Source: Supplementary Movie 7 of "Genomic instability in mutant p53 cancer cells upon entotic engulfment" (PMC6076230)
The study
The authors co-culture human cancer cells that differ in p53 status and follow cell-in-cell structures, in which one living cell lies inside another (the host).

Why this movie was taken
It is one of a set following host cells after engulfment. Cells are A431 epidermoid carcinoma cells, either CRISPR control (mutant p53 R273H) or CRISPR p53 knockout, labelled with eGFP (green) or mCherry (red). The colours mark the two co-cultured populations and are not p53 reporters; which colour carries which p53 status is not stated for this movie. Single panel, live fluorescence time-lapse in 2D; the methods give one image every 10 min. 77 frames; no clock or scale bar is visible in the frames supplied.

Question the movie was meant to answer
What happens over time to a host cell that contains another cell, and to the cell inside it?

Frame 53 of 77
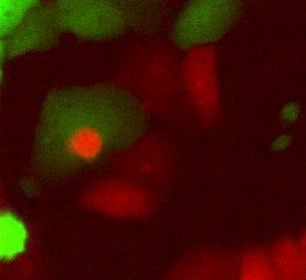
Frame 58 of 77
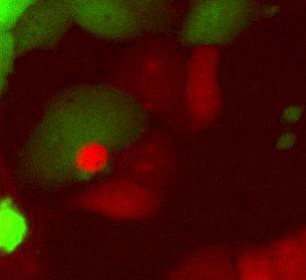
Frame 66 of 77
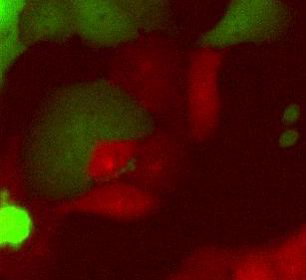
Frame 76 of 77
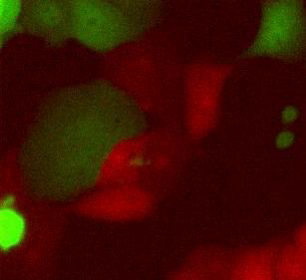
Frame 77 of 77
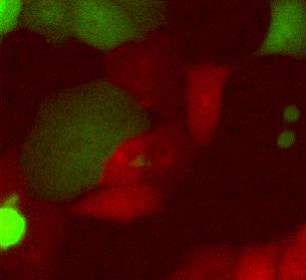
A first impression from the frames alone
Escaping inner cell leaves a torn host strand that persists as an eGFP patch. Seen: an eGFP rim almost rings the inner cell at 62-64, parts at one end, beads by 66, loses its last thread by 67 and gathers into a small patch that stays eGFP-positive among the mCherry cells to the end. Inference: exit tears off sealed host cytoplasm instead of simply reversing entry, leaving a trogocytosis-like remnant on or inside the released cell or a neighbour. This would be a physical mark of a past cell-in-cell event and a route for material transfer between populations. Steady eGFP argues against rapid delivery to an acidic lysosome, since eGFP dims in acid.

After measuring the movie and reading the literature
Escaping inner cell breaks off host cytoplasm
In one of three escapes examined, the thin strip of host cytoplasm over the exit came loose as a cancer cell left its host, shrank into a small patch beside the freed cell, and stayed green to the end of the movie.

What could not be tested comes first. Nothing in these files can show whether the green fragment is sealed, inside a cell or linked by a hair-thin tether; that needs z-stacks and membrane and lysosome markers. The one repeat test available went against generality: of three releases, only this one left a lasting fragment.

A living cancer cell that has been swallowed by a neighbour can sometimes climb back out. The authors used this movie to show a host whose division fails; their figure of it ends with the red cell still inside. The movie runs on, and the red cell escapes.

What is seen, in one event. Around frame 55 the inner cell reaches the host's edge, where a thin green band covers it. As it spreads, the band is stretched into a nearly complete ring (frames 61-64), though its thinnest points are close to noise. It parts at the upper right over frames 64-66, becomes beaded, and loses its lower-left thread by 67, give or take a frame or two. The strip draws up into a compact patch, 11-17 px from the host in all 11 remaining frames. No continuous link is visible, although faint specks lie between at 71-76. Its signal, 1.5-2% of the host's, drifts down about 1% per frame while the host stays flat: persistent, not perfectly steady. mCherry regions away from the host lack such signal, and the inner cell is dark in green, so bleed-through is not the cause. The first reader's description holds.

What it means. The simplest account is mechanical: the host's lip over the exit was pulled apart and the piece recoiled. That cause is inferred. Uptake or transfer is not shown: the patch first lies in the cleft between two red cells, later red overlap may be compression, and its motion follows the neighbour as closely as the released cell. Steady green does not identify a compartment.

Other releases. In Movie 3 the freed cell has no host-coloured blob, but it may never have been fully enclosed. In Movie 9 a host spur touches the freed cells at frames 35-36 and is gone by 37. Green scraps of unknown origin elsewhere in the main movie show that fragments are not unique to release.

Novelty. The passages I searched count escape as survival and mention no remnant. Exit from entosis was known, and neutrophils leaving megakaryocytes carry host components. What is left is one filmed case of a partly precedented event: worth a targeted experiment, not evidence of material transfer.

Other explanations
1. Still joined to the host by an unseen link. About 0.2. For: a thread was there one frame before; faint specks at 71-76. Against: no visible link in 11 frames; the strip retracts away from the host.
2. Ordinary lamella or retraction residue trapped between cells, nothing special to cell-in-cell exit (a variant of the main explanation, about 0.3). For: small isolated eGFP pieces of unknown origin lie on bare ground at right in this movie (supplied frames 20-22, 35-77); 0 of 2 other releases left one. Against: this piece is seen forming from the exit rim.
3. Pre-existing eGFP spot carried by the inner cell. About 0.07. For: a bright spot rides its edge at frames 1-27. Against: not traceable after host mitosis; the patch is followed continuously from the rim.
4. Bleed-through, compression or display artefact. Below 0.03. Against: checks.
5. Active biting (true trogocytosis) by the released cell or neighbour. About 0.1; no direct evidence, untestable here.

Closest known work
Nearest opened: PMC6494422 (passages; megakaryocyte emperipolesis): neutrophils 'emerge intact, carrying MK components with them'. Same: an internal cell leaves alive with host material. Differs: blood cells and lipid dye; authors attribute host-to-neutrophil transfer mainly to microparticles, not a torn exit rim.
PMC5624876 (passages; entosis in A431 and MCF7): same cell line; 4 of 13 traced MCF7 inner cells exited; the outer cell encircles the invader with a flattened protrusion. Differs: no host remnant after exit in the passages read.
Search openings only, not opened: PMC7822940 (vacuolar pH), PMC7563411 (inner cell can leave host viable), PMC7956485 (trogocytosis between non-immune cells).
Seven searches gave no paper showing entotic exit shearing off host cytoplasm; they match open titles and abstracts only. What is left as new: one filmed case of the host's exit lip parting at both ends and persisting as a separate eGFP patch.

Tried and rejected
Bleed-through and saturation: rejected. Origin from the spot at frames 1-27: not traceable through mitosis. Assigning the patch to one red cell by co-motion: inconclusive. Red profile: gap at 64-66, ambiguous later; the frame-77 panel picked the host edge and was not used. Same blob measure in other releases: at most 4.3 in Movie 3 and 6.4 in Movie 9 (frames 34-60), against 25-33 here. It is not a clean negative: host-channel p99 inside the Movie 3 cell is raised at frames 13-18 (57-64, median 26-28) and falls to about 30 by 25-34, and in Movie 9 it is 37-53 at frames 34-40, probably host-edge overlap. Movie 9 frames 65 and 70 were discarded because overlapping red cells contaminate the mask. The measure ignores a 6 px cell edge, so peripheral remnants were checked only by eye.

